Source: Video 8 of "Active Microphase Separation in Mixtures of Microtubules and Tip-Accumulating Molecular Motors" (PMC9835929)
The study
The authors mix purified, stabilised microtubules (bovine brain tubulin, GMPcPP) with human kinesin-4 (Kif4A), a motor that walks to and accumulates at microtubule plus ends, in an ATP-regenerating buffer. There are no cells. They vary the concentrations and film how the material organises itself.

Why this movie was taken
It belongs to the experiments that add PEG, a polymer that bundles microtubules. The text gives 80–90 µM tubulin and 0.1–0.3% PEG for this kind of sample; the matching figure used 100 nM kinesin, 80 µM tubulin and 0.1% PEG in a 30 µm thick chamber. Whether the movie shows exactly that sample is not stated. Microtubules (Alexa 647) are shown in black or grey and kinesin-4 (GFP) in blue. The printed clock reads 1 min in the first frame and 171 min in the last. Scale bars are 100 µm, but magnification and label style differ between these frames, so the movie probably has more than one segment, possibly from different samples.

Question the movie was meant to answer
How do the arrangement and motion of the microtubules, and the distribution of kinesin-4, change over time in this mixture, if at all?

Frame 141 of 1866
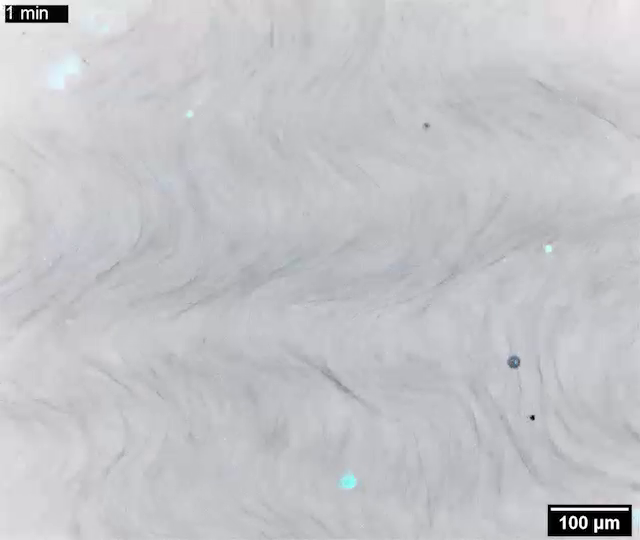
Short, stable filaments and a plus-end-directed motor are the whole machine here. The opening card gives the mixture as 300 nM kinesin-4 (printed "nm"), 0.1% PEG and 80 µM tubulin, so it has three times the motor of the matching figure at the same PEG and tubulin: about one kinesin per 270 tubulins, or roughly six motors per micrometre of microtubule. GMPcPP keeps the microtubules from growing or shrinking, so any rearrangement must come from filaments being moved, bent or bundled. Kif4A burns ATP to walk along them and accumulates at their plus ends; if motors there also grip neighbouring microtubules, they can slide filaments, sort them by polarity and draw plus ends together. PEG favours side-by-side bundling by depletion, which should give the motors more overlaps to work on. The experiment asks whether this mixture flows, contracts or settles into a lasting structure.

At 1 min the microtubules form a dense, nearly continuous network with local alignment: faint bundles run parallel to their neighbours and curve together through broad arcs and chevron-like bends spanning 100 µm or more. Filling the chamber probably aligned them; the bends may be left from that flow or may be an early motor-driven buckling, and a single frame cannot separate these. Kinesin-4 shows no clear pattern tied to the bundles, only faint diffuse patches and a few bright spots that are probably protein aggregates. Motor-rich plus-end layers or asters are not visible yet, and filament polarity cannot be read from this image.

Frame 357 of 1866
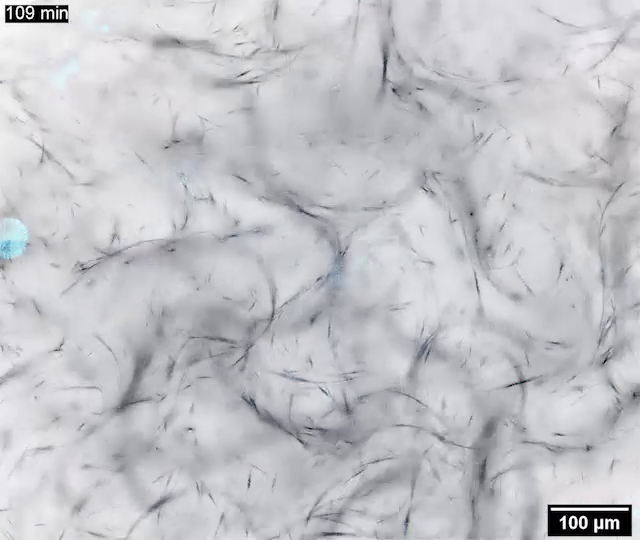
The motors have driven the aligned network into a stirring, extensile-looking fluid that is now breaking into short pieces. By 19 min the faint texture had condensed into long bundles folded into loops 100 µm or more across, making it more likely that the early bends were the start of buckling. The folds keep being replaced, with no lasting pattern through 55 min, so filaments were moved continually rather than drawn into one contracting mass. Probably Kif4A slides antiparallel filaments apart within PEG-held bundles, which lengthen, buckle and break.

From about 73 min the long bundles lose continuity. At 109 min many separate, tapered bundles a few tens of micrometres long lie at mixed angles among the remaining curved tracts, with clearer spaces between. One guess is that sliding sorts filaments by polarity, leaving fewer antiparallel overlaps to join bundles; simple fracture would look similar. Kinesin-4 appears faintly on some dense bundles, but no clear plus-end layer is resolved.

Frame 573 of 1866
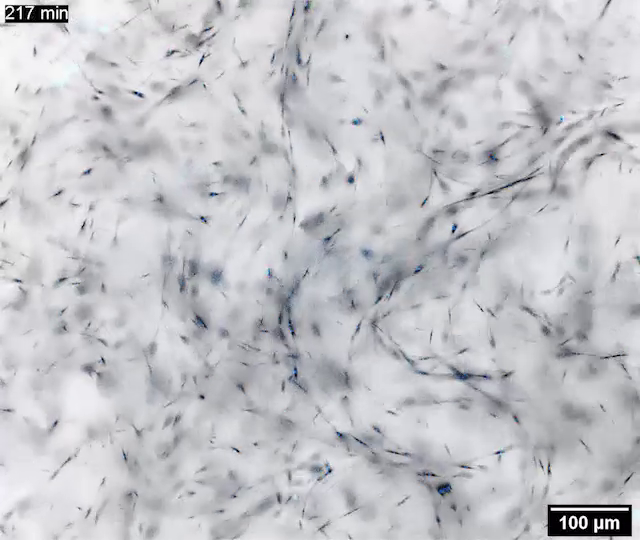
The mixture is changing from a connected, stirring bundle network into a slower crowd of separate short bundles, and kinesin-4 is concentrating on them. Between 109 and 217 min most long tracts are replaced by tapered pieces, many about 20-40 µm long. The typical flow speed falls over the same time, from roughly 15 µm/min at 109-133 min to about 9 µm/min by 145-157 min and 5 µm/min by 181-217 min. The pieces still join in curved streams, which form and vanish between 163 and 217 min, so motors are probably still driving flow, but with fewer connections to carry the force.

Kinesin-4 is barely visible on the bundles until about 145 min. Compact motor-rich spots are clear by 163 min and common by 199-217 min, some near the middle of a piece with microtubules tapering away on both sides. Slowing alongside core formation strengthens the earlier sorting guess: sliding probably brings plus ends together at a shared motor-rich centre, leaving minus ends outward and few antiparallel overlaps between pieces. Motors simply collecting on dense bundles, or aggregating there, remains possible, because polarity is unlabelled and many pieces show no resolved spot, and falling ATP could also slow the flow.

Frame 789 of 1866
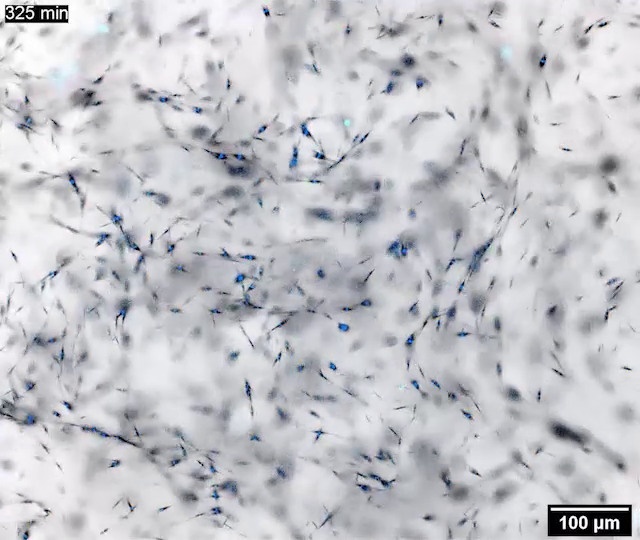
The network has nearly finished breaking into discrete motor-centred bundles, and its flow is slowing. Between 217 and 253 min the curved streams are replaced wholesale, but from about 271 min a tract at the left edge, below mid-height, stays in roughly the same place through 325 min. Long streams are now scarce. Sliding has probably used up most antiparallel overlaps, leaving few links to carry force between pieces; falling ATP or motor activity could also slow the flow.

Kinesin-4 has gathered into many more, brighter cores. Most sit partway along a spindle-shaped piece with microtubules tapering from both sides, which strengthens the reading that plus ends meet at a shared centre. Some cores lie in chains or at junctions of several arms, so pieces may be joining through their motor-rich centres, although chance crossings could look the same. Many pieces still lack a resolved core, and polarity remains inferred. Nothing contracts into one mass.

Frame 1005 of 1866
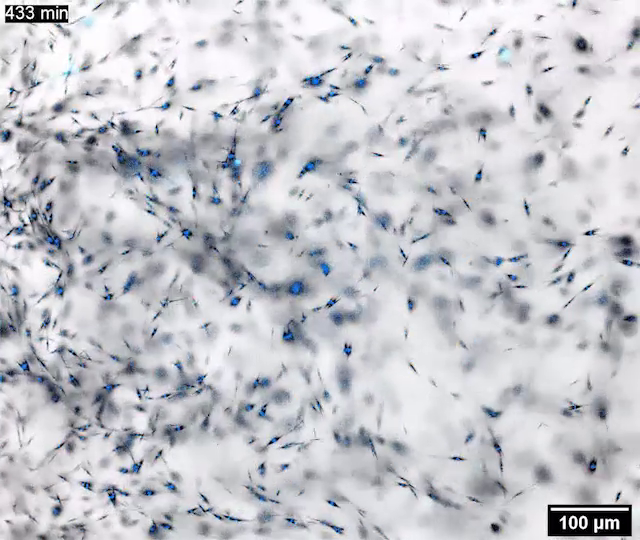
The mixture now behaves more like a slowly drifting suspension of motor-centred bundles than a connected active network. The long tract that had held its place at the left edge breaks up by about 379 min, and no comparable stream replaces it. Most sharply focused pieces are short spindles with a kinesin-4 core and microtubules tapering to either side, and the cores roughly double in number. This fits sorting nearing completion, with plus ends shared at the core and few antiparallel overlaps left to link pieces.

Motion has not stopped: pieces move at about 1.5-2 µm/min. Between 343 and 433 min those across the middle of the field drift about 100 µm toward the left edge, while those nearest that edge move only about half as far and bright spots probably stuck to the chamber stay put. The stage is therefore not moving, and the bundles are converging on the left, where microtubules become visibly denser while the centre and right thin out. A slow, local contraction, or fluid drift that piles pieces up, would both look like this. One cluster of cores left of centre travels with this drift; it is compact at 343-361 min but looser by 415-433 min, which weakens the idea that nearby cores are fusing permanently. Nothing collapses into one mass.

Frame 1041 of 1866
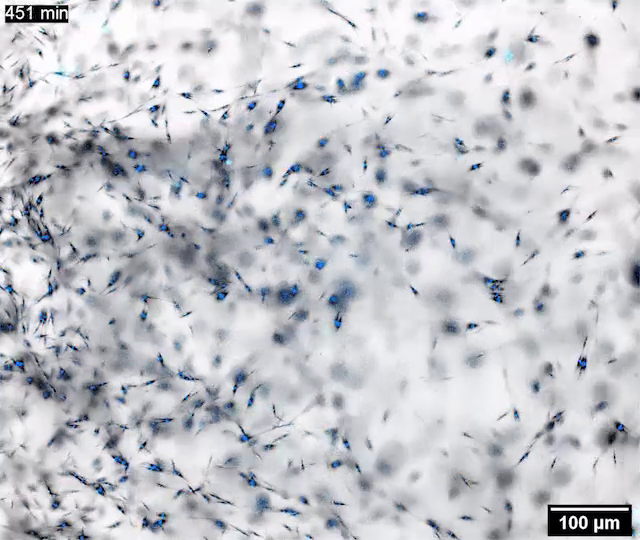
The motor-centred bundles are still separate, but some now pack side by side. In the sparse region right of centre, a few pieces that were loosely scattered at 433 min draw together by about 439 min. By 443 min they form a stack roughly 30 µm tall, with kinesin-4 cores in a column and microtubules projecting sideways, and the stack holds through 451 min. PEG-driven bundling would favour this flank-to-flank contact, while Kif4A at shared plus ends may keep the cores in register, a possible step toward a layered plus-end sheet. Core fusion is not visible, and crowding by drift could also bring the pieces together.

Below the stack, other pieces meet end to end in a chain roughly 80 µm long, probably through their tapered microtubule tips.

The leftward drift continues but weakens away from the crowded side: pieces left of centre still move about 1 µm/min toward the left edge, those just right of centre about half as fast, and those at the right show little net travel while they keep changing neighbours. Pieces nearest the left edge also lag, so the left goes on getting denser without collapsing into one mass.

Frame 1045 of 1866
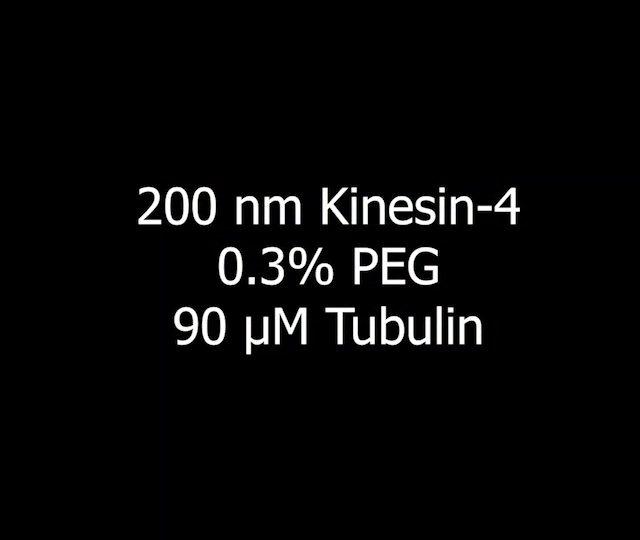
The first mixture's story ends here at 451 min, as a suspension of separate motor-centred bundles, some stacked, that never contracted into one mass. A title card now introduces a different mixture: 200 nM kinesin-4 (printed "nm"), 0.3% PEG and 90 µM tubulin. No microtubules or motors are visible, so nothing here shows the earlier bundles changing further, and whether their stacks would have grown into sheets stays open.

Against the first mixture (300 nM, 0.1% PEG, 80 µM), PEG triples while the motor falls by a third and tubulin rises slightly. The new recipe has roughly one kinesin-4 per 450 tubulins instead of one per 270, or about four motors per micrometre of microtubule instead of six, so crosslinking would depend even more on motors collecting at plus ends. PEG is at the top of the study's range, where stronger depletion should favour thicker, more cohesive bundles. If this sample organises faster or further, extra motor cannot be the reason and PEG becomes the leading candidate, although three quantities change at once. My guess is that the network will stay connected longer and may contract or form larger plus-end layers.

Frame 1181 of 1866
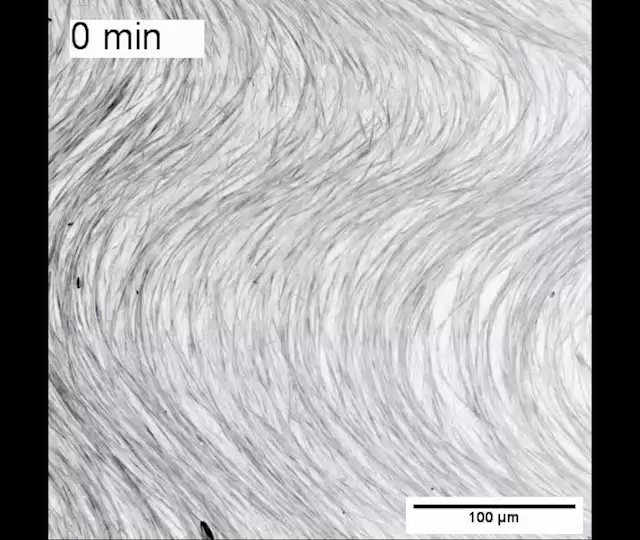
The second mixture starts as a connected, aligned bundle network that is already buckled. At 0 min distinct microtubule bundles run side by side across the roughly 340 µm field and bend together in an S-shaped wave, with opposite bends about 150 µm apart. Loading flow alone would tend to leave straighter alignment, so Kif4A sliding antiparallel microtubules has probably lengthened the bundles until they buckled sideways, before imaging began. One frame cannot show motion, and uneven filling could also bend them.

The bundles look more condensed than the first sample's faint early texture, which fits stronger PEG depletion, although magnification and elapsed time before imaging may differ. Lens-shaped gaps tens of micrometres long open between bundles in the right-hand bend, perhaps where bending splays them apart.

Kinesin-4 gives only a faint diffuse signal, with no motor-rich cores or layers. Plus-end sorting is therefore not yet visible, and my guess about contraction remains untested.

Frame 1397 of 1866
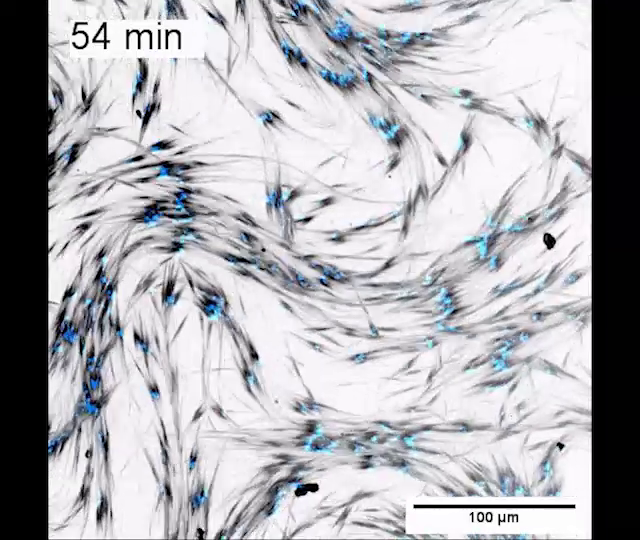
The second mixture keeps a connected network while its microtubules gather into thick tracts and kinesin-4 collects into ever more, and larger, cores. The even, buckled sheet separates by 9-18 min into tracts up to about 50 µm wide with nearly empty spaces between, probably through PEG-driven cohesion plus Kif4A sliding. Bundles move at roughly 20-30 µm/min for most of this time, so the tracts are rearranged wholesale every 9 min, but nothing collapses into one mass.

Kinesin-4 spots are sparse at 9-18 min and numerous by 27 min, far sooner on the clock than in the first mixture. This mixture has less motor per tubulin, so more kinesin cannot explain the head start; tighter PEG bundling, which keeps filaments within reach of shared motors, is the likelier cause, though tubulin and imaging also differ. By 45-54 min the tracts loosen into spindles, and the cores are both larger and about twice as numerous as at 27 min. Columns of cores lying across their microtubules, with filaments extending to both sides, appear at about 48-52 min and again at 54 min, when one is roughly 50 µm long. This looks like early plus-end layering: neighbouring spindles probably align their cores by side-to-side bundling, with Kif4A linking them. Polarity is still inferred, and whether the columns will last is unknown.

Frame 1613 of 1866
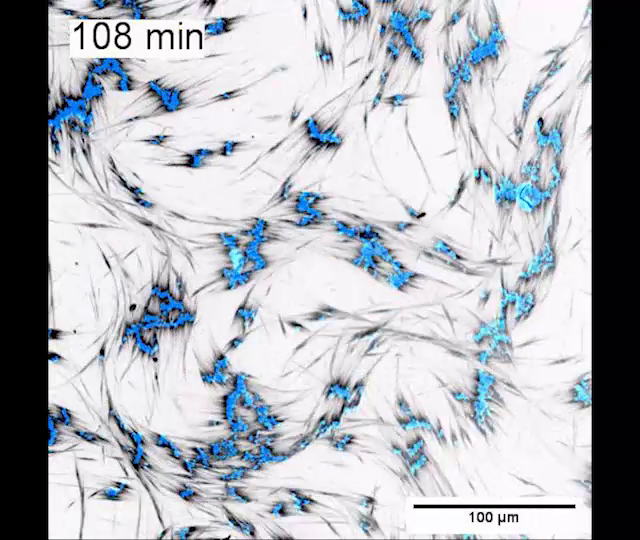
Kinesin-4 cores are joining edge to edge into continuous plus-end layers while the tracts that carried them thin out. The 54 min column cannot be followed to 63 min, but similar rows multiply, and from 81 min many cores form bent, branching ribbons. By 108 min these are often 30-60 µm long, with dense microtubules bristling from both flanks. This strongly supports the layering guess: Kif4A probably holds plus ends together in a shared sheet, with minus ends outward, while PEG bundles neighbouring spindles flank to flank. Sticky motor clusters could also fuse, and polarity is still unlabelled.

Some ribbons enclose loops or a triangular mesh, perhaps layers that buckled or met at branches.

Flow rearranges the tracts through 90 min, then seems to slow: a bright, crumpled motor patch near the right edge moves roughly 50 µm by 99 min and about 15 µm by 108 min. Sorting may be using up antiparallel overlaps, or ATP may be falling. Thin bundles still bridge some layers, and material condenses locally without collapsing into one mass.

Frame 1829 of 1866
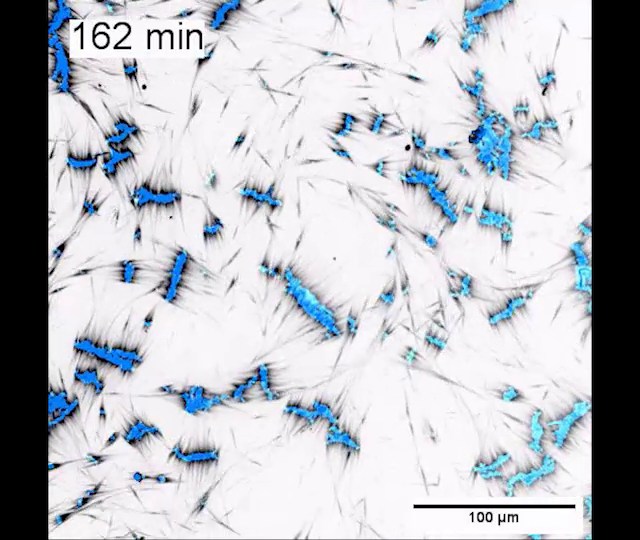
The plus-end layers are becoming compact, separate bars as the network linking them comes apart. At 126 min, motor-rich ribbons and meshes still form a chain from the left edge to mid-field. A perforated layer left over at lower left closes its gaps between 135 and about 147 min and stays about 40-45 µm long, with microtubules bristling from both flanks. Kif4A is probably drawing neighbouring plus ends together while PEG packs the flanks side by side, straightening the sheet; a sheet turning edge-on could look similar. The total area covered by motor hardly changes after 108 min, so existing layers are being tidied and separated more than enlarged.

The slowing suggested at 108 min continues: typical speeds fall from about 5-6 µm/min at 110-125 min to about 2 µm/min from 135 min. A central bar about 50 µm long can be followed from 126 min; it turns through roughly 100° by 147 min with its length unchanged, then turns only a little. It behaves like a coherent body that is still being pushed or carried by fluid. Ribbons also part at thin necks, one at lower centre at about 141-142 min and a neighbouring contact at 155-157 min. Connecting bundles grow scarcer, so force probably no longer spreads between layers, though falling ATP could contribute. My contraction guess fails globally; larger layers did form.

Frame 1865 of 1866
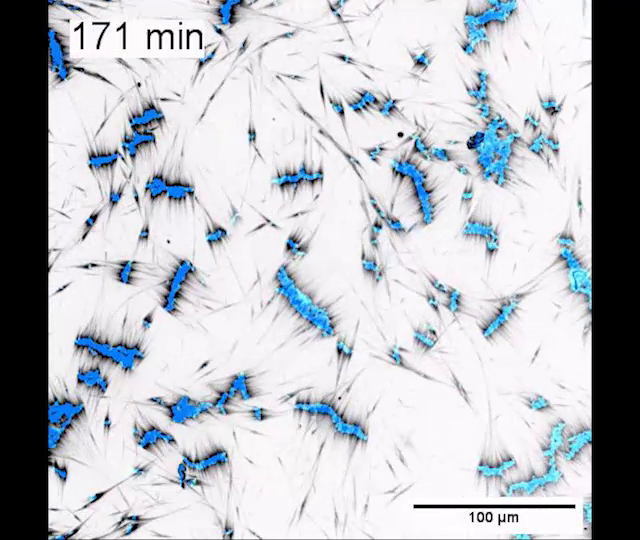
The second mixture ends as discrete plus-end layers that are still slowly joining and shedding pieces. Kif4A probably keeps tying neighbouring plus-end edges together while PEG packs the microtubule flanks. In the upper middle, two small motor-rich bars turn and line up edge to edge into a row by about 169 min. At lower right, two layers join into a branched ribbon, and the stepped lower-centre ribbon smooths into one arc about 45 µm long. A small core also separates from the upper end of the central bar, so growth is not one-way; the total area covered by motor stays about the same.

Layers move unevenly: one in the upper left-centre travels roughly 25 µm and rotates, while the wide lower-left bar barely shifts. This rules out stage drift, but residual sliding and fluid flow could both contribute. Thin spindles still gather into a diagonal stream near the top, so some bundle linkage persists.

Neither mixture contracts globally within its filmed time. This one forms much larger, two-sided layers with less kinesin-4 and three times the PEG of the first. Extra motor is therefore not what made them larger; PEG is the leading candidate, but the small rise in tubulin, possible differences between chambers and the continuing motion leave the cause and final steady state unresolved.

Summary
Stabilised microtubules cannot grow or shrink, so ATP-driven Kif4A and PEG bundling must do the rearranging. Kif4A probably slides antiparallel filaments and gathers at plus ends, linking them, while PEG holds filaments side by side.

In the first mixture (300 nM kinesin-4, 0.1% PEG, 80 µM tubulin), a faint aligned network at 1 min became long, folding bundles by 19 min and kept reorganising at roughly 20-30 µm/min. From about 73 min it broke into short pieces. Kinesin-4 cores were clear by 163 min and common by 217 min, while flow fell to about 5 µm/min by 181 min and 2 µm/min by 253-325 min. At 451 min the system was a suspension of motor-centred spindles, some stacked, drifting and crowding toward the left.

In the second mixture (200 nM kinesin-4, 0.3% PEG, 90 µM tubulin), a buckled sheet separated into flowing tracts by 9-18 min. Cores were numerous by 27 min and aligned in rows by 48-54 min. They formed ribbons from 81 min and, by 171 min, mostly separate layers up to about 50 µm long, with microtubules bristling from both flanks. Flow slowed from 20-30 µm/min early on to about 7 by 95-105 min and 2 from 135 min.

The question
Microtubules go from a connected, aligned network, through repeatedly reorganising bundles, to separate motor-centred structures. Kinesin-4 goes from diffuse to concentrated: in small cores in the first mixture (1, 325 and 451 min), and in cores that join into extended layers in the second (0, 54, 108 and 171 min). Motion weakens as connections are lost, but does not stop. Neither sample contracts into one mass, unlike the 4 µM microtubule sample in the same paper's Video 7, which shrinks to a single band within about half an hour.

The movie answers the descriptive question clearly. It answers the mechanism only partly: polarity is unlabelled, sliding is inferred, and ATP is unmeasured. The second mixture makes larger layers sooner with less motor, so extra kinesin is not the reason; threefold PEG is the leading candidate, but tubulin and possibly the chamber also differ. The final steady state is not shown.

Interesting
1. Flow may undo itself. In both mixtures speed drops roughly tenfold as motor-centred cores accumulate, perhaps because sorting uses up antiparallel overlaps, or because crowded plus ends jam: with the crosslinker PRC1, absent here, Kif4A-driven sliding stalls when motor-rich ends meet (PMC6200392). Moderately confident; falling ATP could contribute. Add fresh ATP late, and separately add unsorted microtubules, to see which restores flow.

2. Layers seem to grow mainly along their edges, then stop. At 171 min the bars are about 10 µm wide but differ greatly in length, so microtubule flanks may block face-to-face stacking; total motor-covered area is nearly flat after 108 min. Moderately confident about the shape, less about the cause; projection could mislead. Take confocal stacks while varying microtubule length, with polarity-marked filaments.

3. Layers bend, branch, join and shed pieces, yet one 50 µm bar turned about 100° between 126 and 147 min without changing length, and a crumpled motor-rich patch persists at upper right. They may be coherent but flexible sheets with remakeable plus-end links. Tentative, since sticky motor clusters or tilted sheets could look similar. Photobleach the kinesin to measure its exchange, and track joining and splitting in three dimensions with and without ATP.

